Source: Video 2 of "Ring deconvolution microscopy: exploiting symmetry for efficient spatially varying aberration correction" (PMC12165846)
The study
The authors develop image-deblurring methods for microscopes whose blur changes across the field of view, and compare them with existing methods on several microscopes and samples.

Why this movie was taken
It is one of two videos of live tardigrades (Hypsibius exemplaris Z151, mixed-stage adults, 3–6 weeks old, starved and non-starved mixed), stained overnight with a fluorescent nucleic acid gel stain (excitation 502 nm, emission 530 nm) and isolated on a glass slide. Filmed with a UCLA Miniscope v3, a miniature fluorescence microscope; shown in greyscale, brighter meaning more signal. All five panels show the same recording. Top, left to right: Measurement (raw), Deconvolution (one blur pattern, measured at the field centre, applied everywhere), U-Net (baseline neural network). Bottom: Ring deconvolution (blur varies with distance from the centre) and DeepRD (neural network given the lens aberration values). Each frame was deblurred separately. 100 frames; frame interval and scale are not given. The paper does not identify the other bright material in view.

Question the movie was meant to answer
How does the visible detail of a moving live animal compare between the raw recording and each processing method, in different parts of the field?

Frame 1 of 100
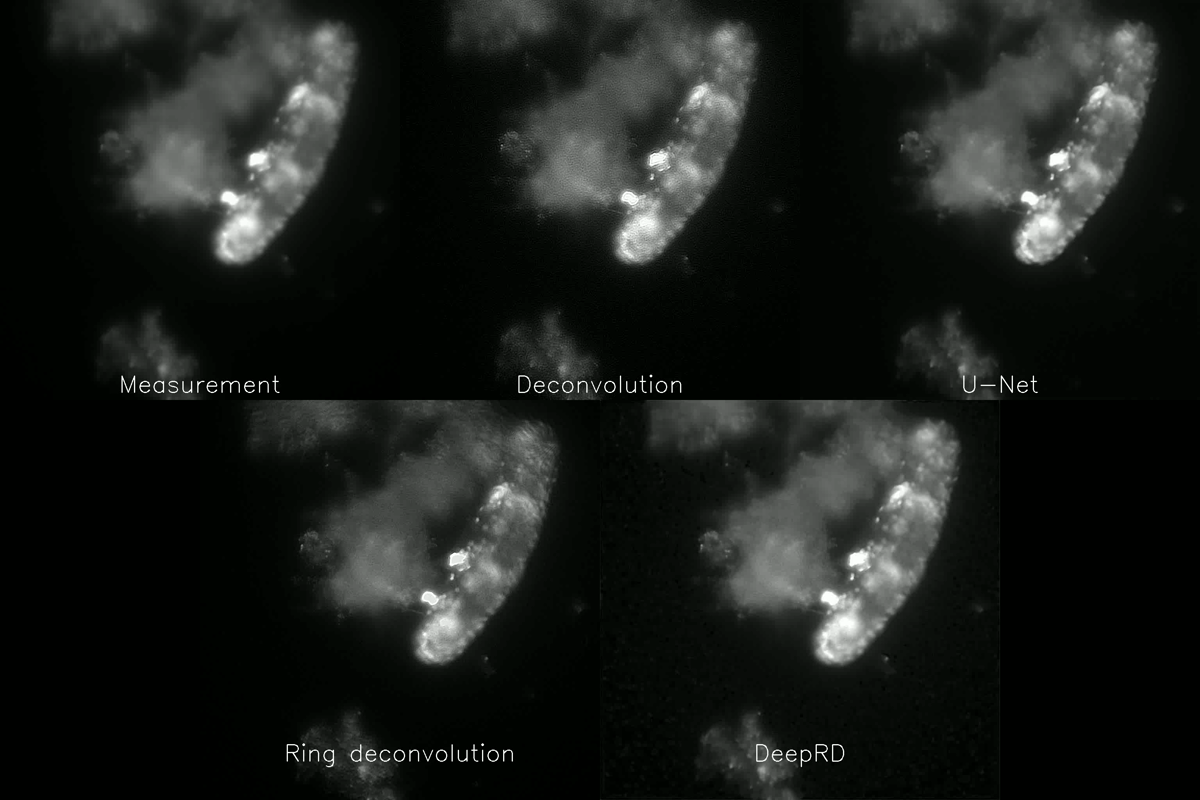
The subject is a live, hydrated tardigrade, *Hypsibius exemplaris*, an animal of roughly 1,400 nuclei as an adult (PMC10924213) inside a flexible cuticle. It has no circulatory vessels or rigid skeleton. From other work, fluid in the body cavity bathes the gut, gonad and free storage cells, and its pressure keeps the body firm while small muscles attached to the cuticle bend the trunk and move four pairs of clawed legs. The nucleic acid dye should favour nuclei, but overnight staining can also mark gut contents, microbes and material stuck to the cuticle, so brightness alone does not identify a cell type.

The animal is now elongated and gently bowed rather than contracted into a tun, as expected of an active, hydrated tardigrade. Its smooth convex side is probably dorsal. The concave side, where the brightest clumps lie, is probably ventral; those clumps could be legs, adhering debris or strongly stained tissue. Puncta along the body edge may be epidermal nuclei, and the larger interior patches may be gut or storage cells. I cannot yet tell head from tail. The hazy masses beside it are probably out-of-focus algae or detritus.

The recording tests whether such small structures stay resolvable as the animal moves from field centre to edge; one frame cannot show movement.

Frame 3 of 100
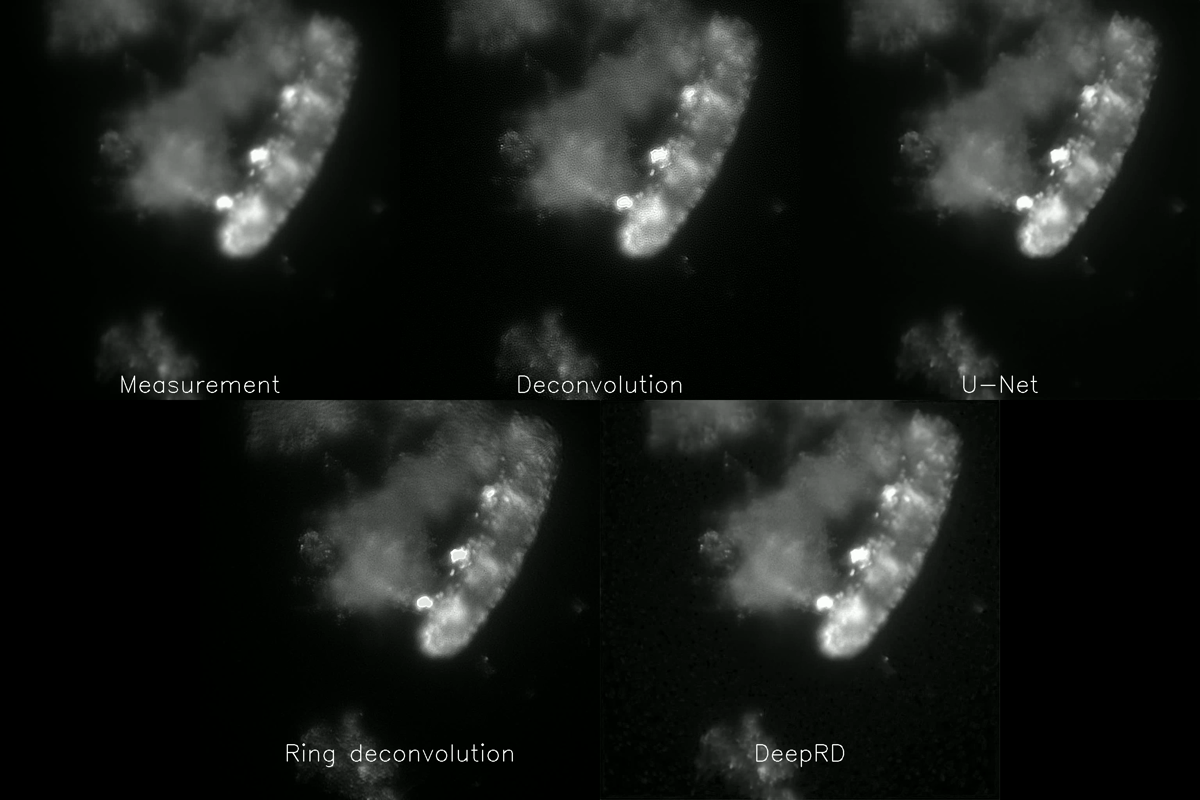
The tardigrade is actively moving: its trunk shifts slightly lengthwise while structures along the concave side move relative to it. The surrounding masses stay put, so this is the animal's motion rather than stage drift. The bright clump nearest the lower, rounded end moves outward and opposite to the trunk, the middle clump travels roughly with the body, and the upper one changes from an elongated patch to more compact spots nearer the margin. Such unequal motion favours legs, or stained material carried on them, over one rigid mass of debris, and supports the concave side as ventral.

Muscles anchored to the cuticle probably swing individual legs against the pressurised body, as in other tardigrades. The lower clump does not stay fixed to the surroundings, so I cannot call it a planted leg pushing the trunk. The ring-like tissue pattern in the rounded end becomes less distinct, probably because that end rolls or shifts in depth. Neither end is yet identifiable as the head.

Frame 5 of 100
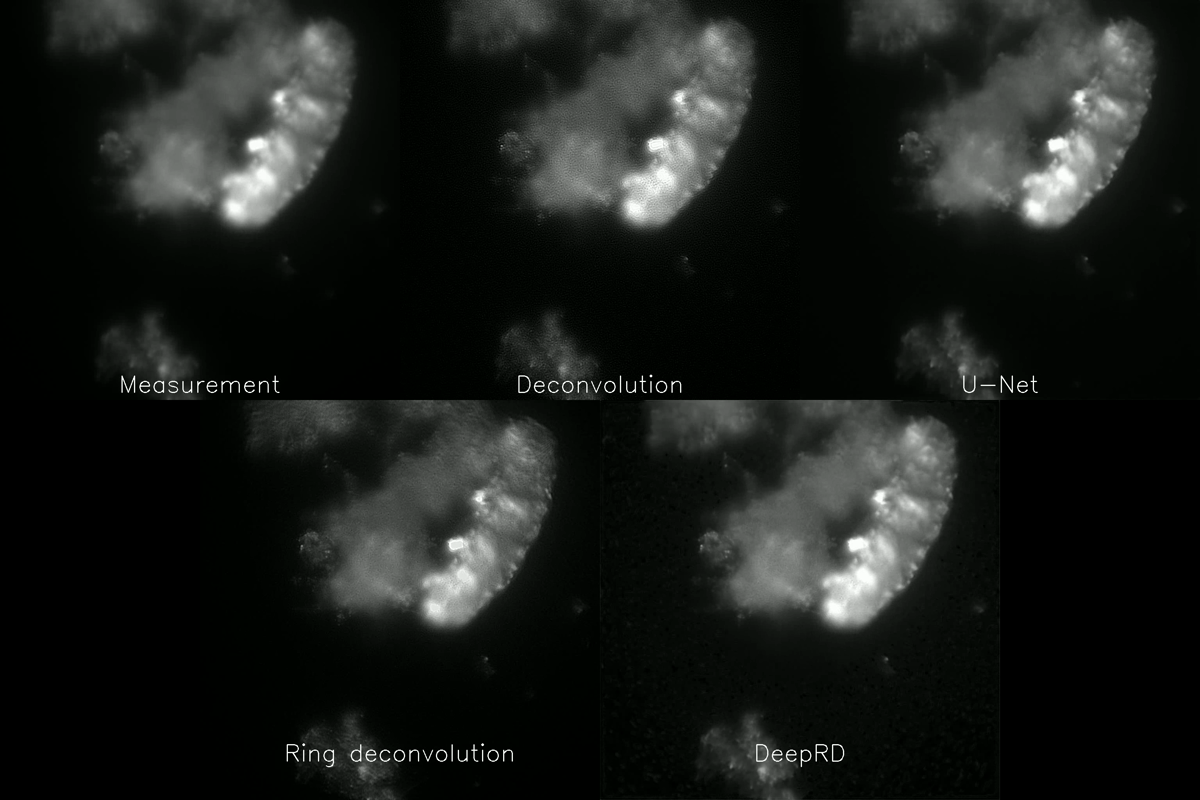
The tardigrade is shortening along its lower half. The lower, rounded end draws up toward the mid-trunk over both frame steps while the upper end hardly moves, so the body becomes roughly a tenth shorter, broader and more strongly bowed. Longitudinal muscles probably pull the cuticle inward, and because the body fluid is nearly incompressible, lost length becomes girth. Tissue packed into a thicker stack would also explain why that end brightens, though tilting out of the focal plane could add to both effects.

The lowest ventral clump merges with the retracting end and is no longer separate, as expected if a leg is pulled in or covered by the trunk. The middle clump shifts only a little. Along the lower dorsal edge, puncta now stand out as a spaced row, perhaps epidermal nuclei in a gathering body wall or ones rolled into focus. One partial shortening fits ordinary movement and gives no evidence of tun formation.

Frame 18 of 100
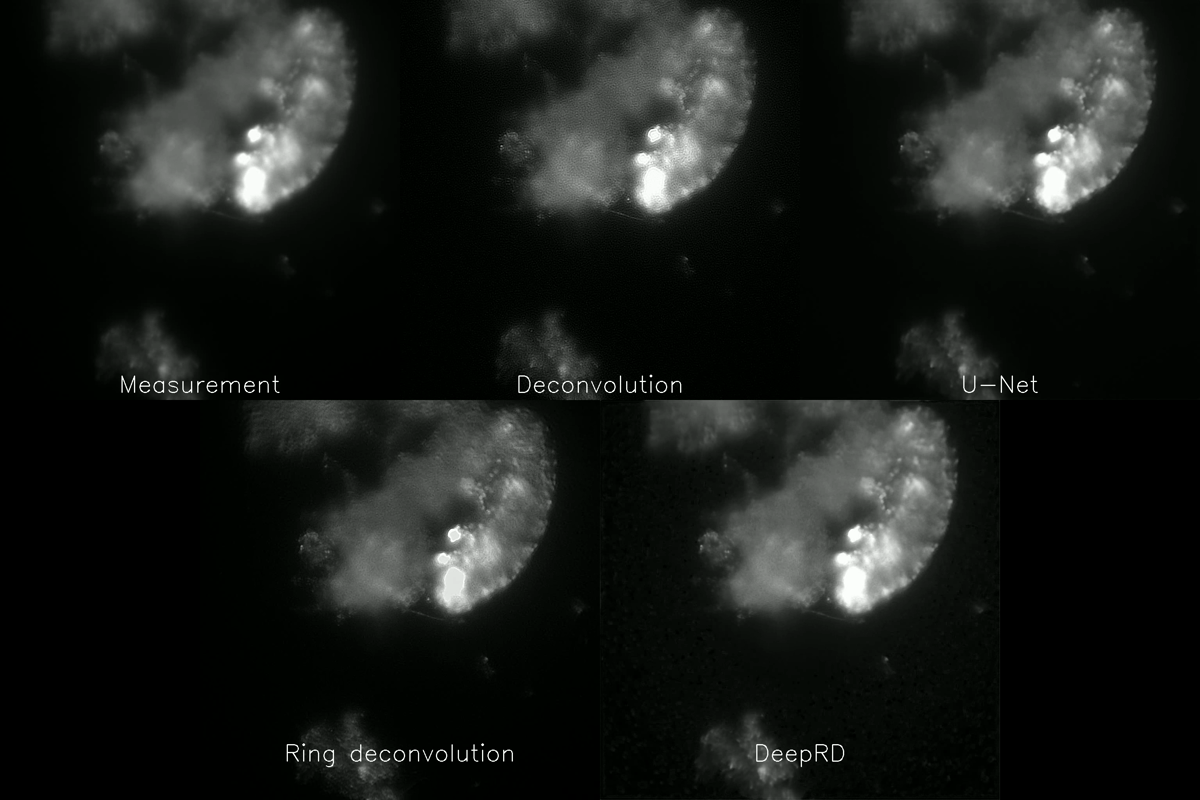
The tardigrade finishes curling ventrally early in this interval, then largely holds the posture. By about frame 9 the lower end has tucked toward the ventral side and the lower back has changed from nearly straight to rounded. After frame 11 only small adjustments follow. Ventral longitudinal muscles probably shorten more than dorsal ones, then keep enough tone to hold the bend. Tardigrades are known to lack circular body-wall muscles, so re-extension would rely on body-fluid pressure and opposing muscles.

A small rounded lobe now stands out between the middle clump and the very bright lower end. It could be the leg that merged with the trunk earlier, now re-emerging, or a fold of the bent body. The upper ventral clump has given way to fine granules, probably because that region rotated. Puncta persist along the rounded back, as expected of structures in or on the body wall. A thin thread now visible beside the tucked end may be debris the retreating body uncovered.

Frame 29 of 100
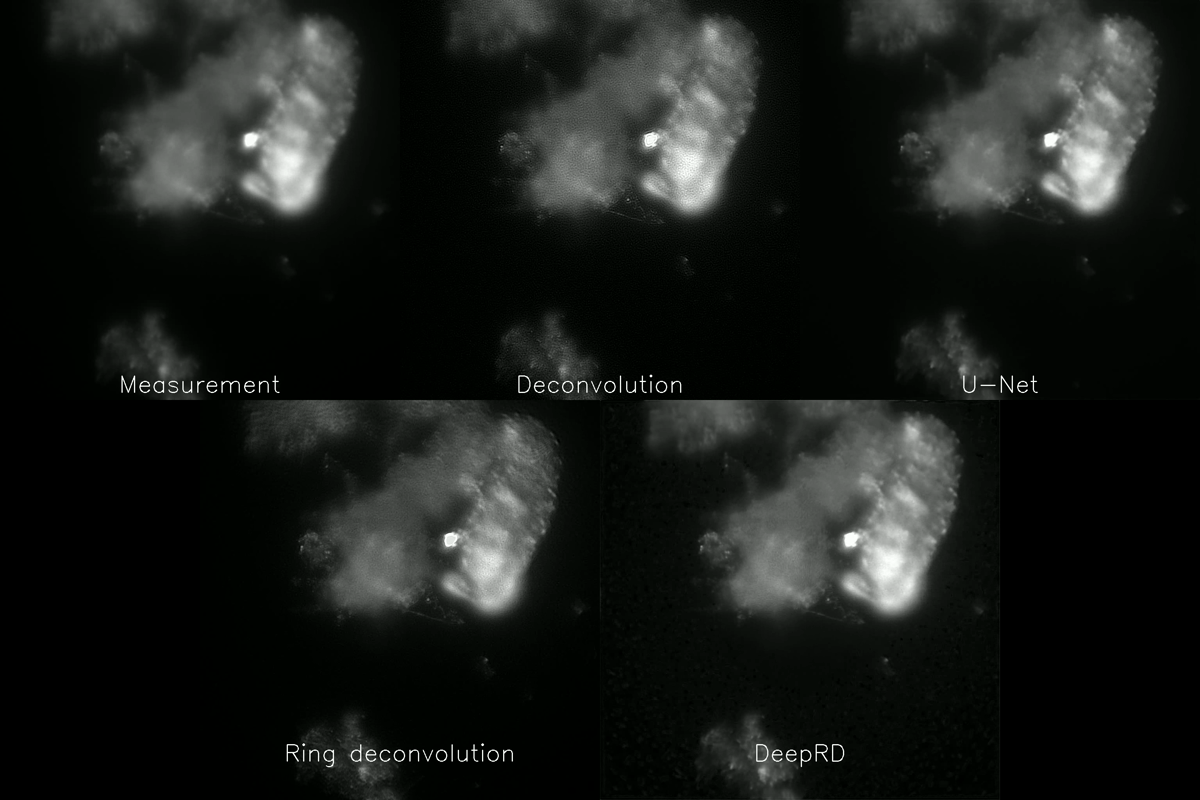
The tardigrade holds its ventral curl until about frame 25, then releases it quickly. By frame 27 the lower end has swung dorsally, and by frame 29 the lower back has gone from rounded to flat or slightly hollow. Ventral longitudinal muscles probably relax while dorsal ones shorten. A hollow back suggests active dorsal pull, since body-fluid pressure alone should not bend it that way.

As the trunk moves away, the small ventral lobe at first lags near its old position, standing out as a separate spot. That favours an appendage over the body fold I suggested as an alternative, though it does not prove gripping. By frame 29 the compact spot has become a blurred, finger-like lobe that reaches from the lower end to where the spot had been. This is probably the same leg, stretched out and then pulled along by the trunk. The middle clump remains in place.

The lower end's intense core spreads into a smooth glow and its wall puncta vanish, so it probably also rolled or left focus; less overlapping tissue may contribute.

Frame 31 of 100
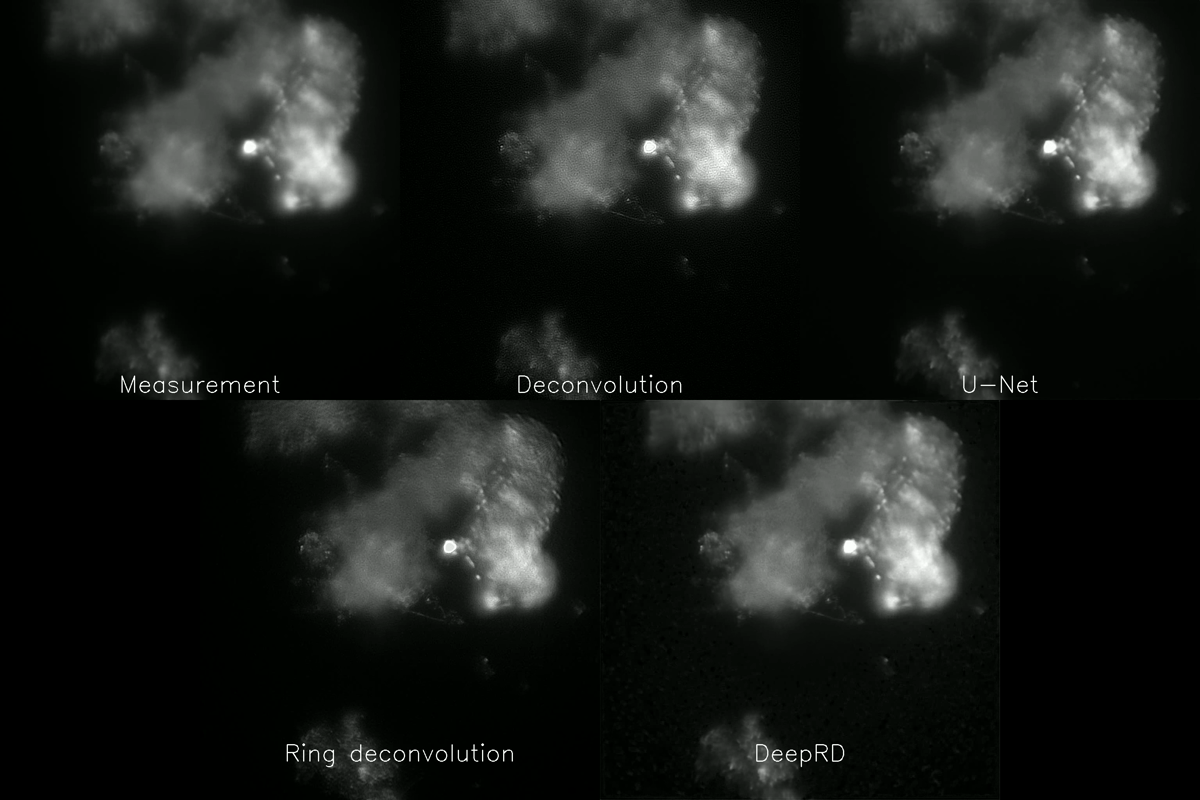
The tardigrade bends its lower half farther dorsally, reversing the earlier ventral curl. The rounded end swings outward over both frame steps, most of it by frame 30, and a notch forms in the lower back while the upper trunk stays nearly still. Dorsal longitudinal muscles probably keep shortening as ventral ones lengthen; the soft cuticle folds on the short side, and displaced body fluid may help swell the end beyond the notch. Some twisting probably contributes.

The ventral wall is now exposed as a line of discrete puncta from near the middle clump to the lower end. These could be epidermal nuclei in wall that has unfolded and turned into focus, though stained surface particles would look similar. The middle clump stays almost in place as the trunk pulls away, linked to it by a faint, spotted bridge. That suits a leg with bright material at its tip, perhaps held or stuck there. The finger-like lobe gives way to a compact bright spot at the lower ventral corner, probably the same leg retracted or turned end-on.

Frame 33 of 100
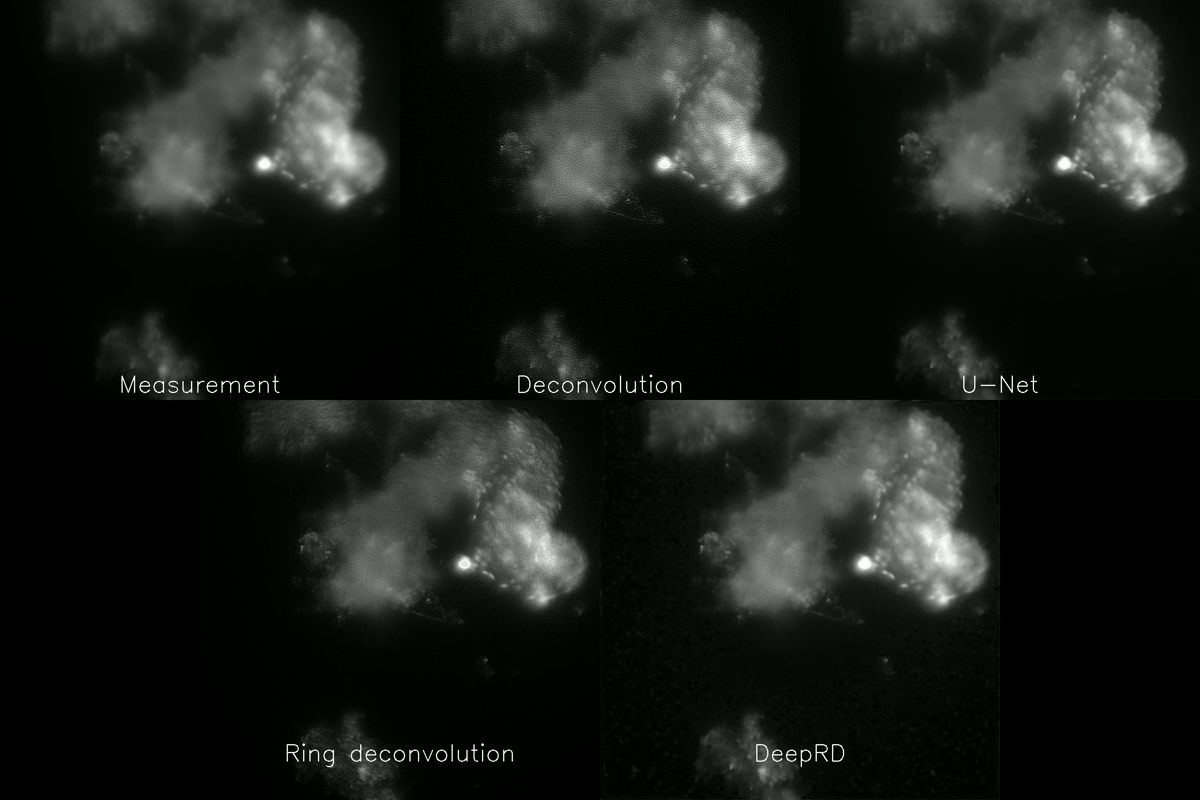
The tardigrade drives its dorsal bend farther, and the bend now carries the middle clump with it. Over both frame steps the rounded end swings outward and the notch in the back deepens, while the upper trunk barely moves, so contraction is probably concentrated in dorsal longitudinal muscles near that notch.

The middle clump, nearly stationary before, shifts toward the lower end along with the adjoining wall. This weakens my suggestion that it was held or stuck; any grip has slipped or released, though a leg or attached debris would both be dragged this way. The lower end travels farther than the clump, and the row of puncta between them swings round and spreads out, as expected if relaxing ventral muscles let the flexible wall unfold and lengthen. Some spreading could be rotation.

Interior patches and puncta in the lower half become more distinct, probably because the trunk is rolling or changing depth; the patches could be storage cells or gut.

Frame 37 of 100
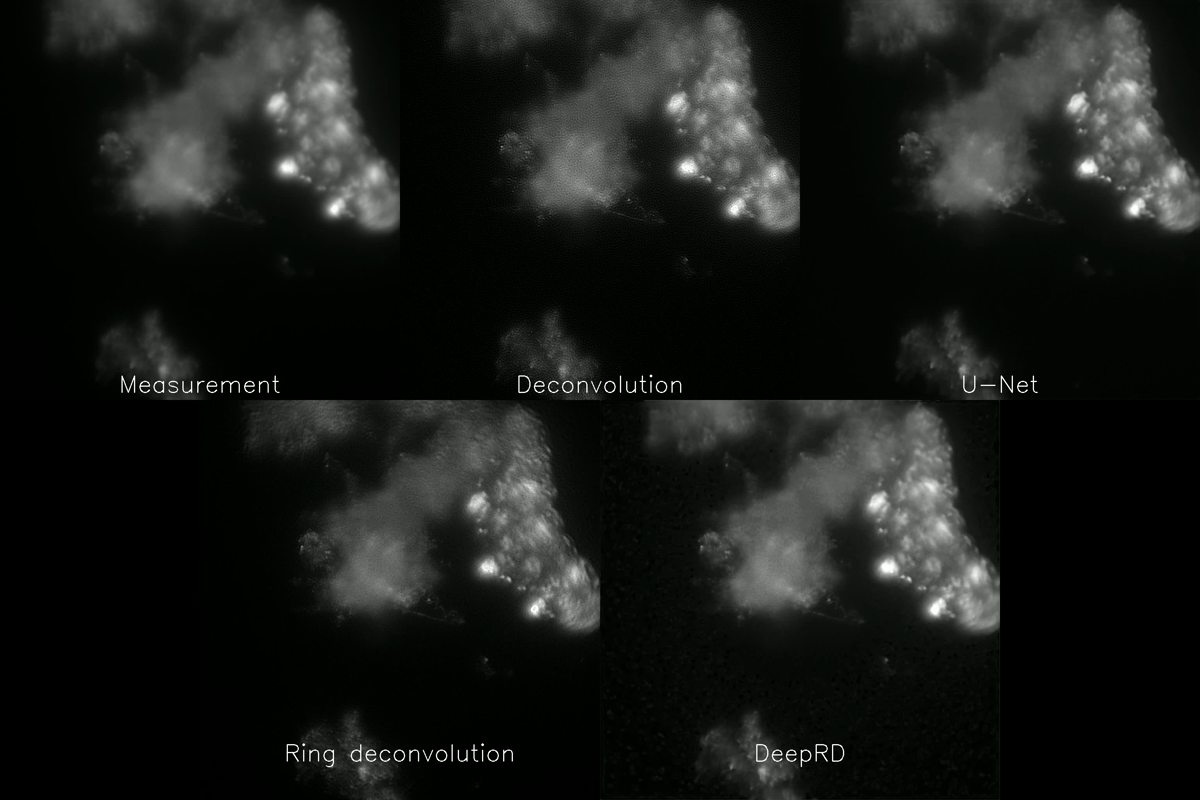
The tardigrade reverses again, from dorsal bending to stretching out. Through frames 34 and 35 the lower end pushes outward until its tip leaves the field. The notch then opens, and by frame 37 the end swings back ventrally, leaving the back almost straight. Dorsal longitudinal muscles probably relax, while body-fluid pressure re-extends the trunk and ventral muscles pull the end round.

The upper ventral clump, reduced to faint granules, brightens abruptly at frame 36 and shifts toward the lower end by frame 37. Three compact clumps now sit at similar spacing along the ventral margin, which strongly favours serial legs over chance debris. Dense nuclei in the legs, perhaps including claw glands near their tips, could explain the brightness, though stuck material remains possible.

The interior glow breaks into separate rounded patches across the trunk, probably because the tissue is thinner and better focused. Two granular ones, each lying between neighbouring legs, are spaced about one leg interval apart. That repeat suits ventral trunk ganglia, which in tardigrades are segmental clusters of nerve-cell nuclei placed ahead of each leg pair (PMC4015553). The other patches could be free storage cells.

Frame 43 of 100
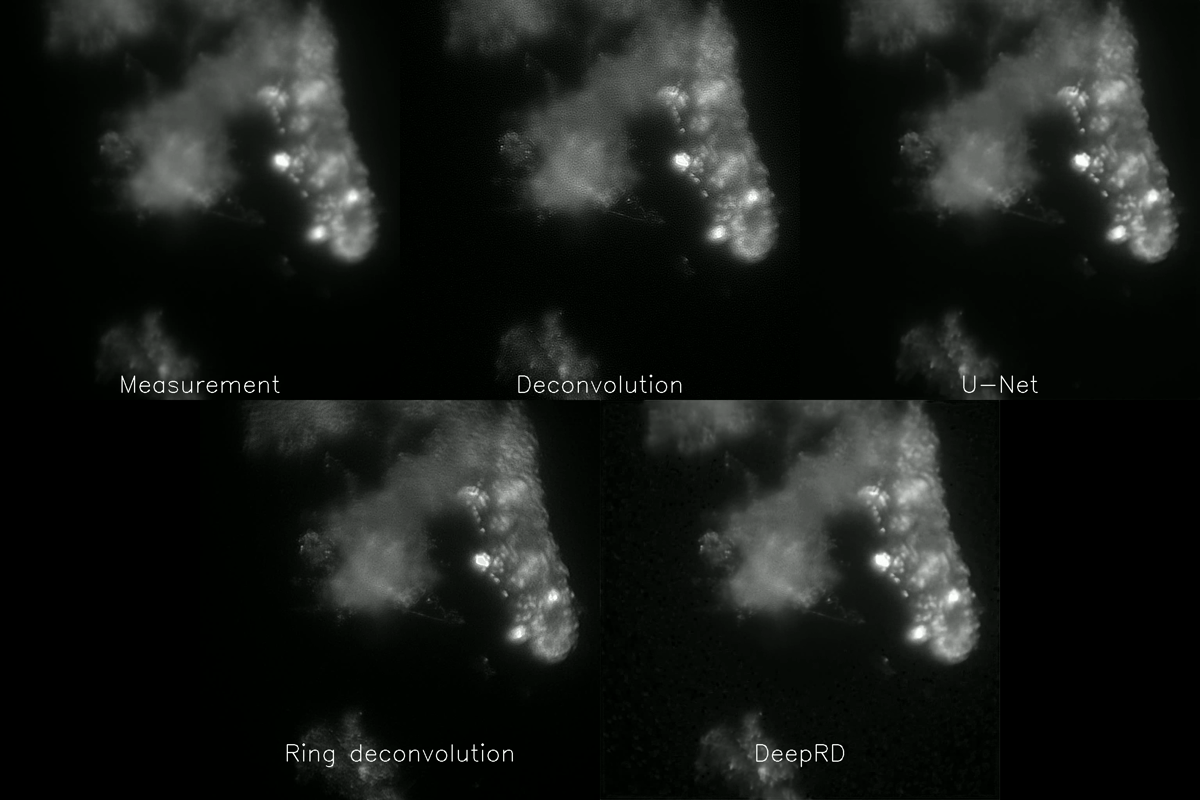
The tardigrade keeps stretching out while its lower leg starts to step. The lower half grows longer and slimmer as the rounded end swings ventrally and back fully into view, probably because dorsal muscles relax and body-fluid pressure re-extends the trunk. Over the same frames the gap between the middle and lower ventral clumps opens at frame 39, closes by frame 41 and opens by about two fifths to frame 43. The middle clump shifts much less, so the lower leg is swinging toward the rounded end and back, probably under its own muscles.

The upper clump opens at frame 38 from a compact mass into several small spots, with puncta trailing to the trunk, much like the middle clump's bridge. This repeated pattern further supports legs, probably turning or extending; the spots are too blurred to call claws.

Bright spots across the trunk lie level with the middle and lower clumps. They are probably opposite-side legs, so my dorsal and ventral labels may be partly lateral. One granular patch lies midway between these two leg pairs, on the body's midline. That position strengthens the case for a trunk ganglion.

By frame 43 the rounded end shows a brighter rim around a darker centre, which could be stained wall around fluid or an organ such as the pharynx.

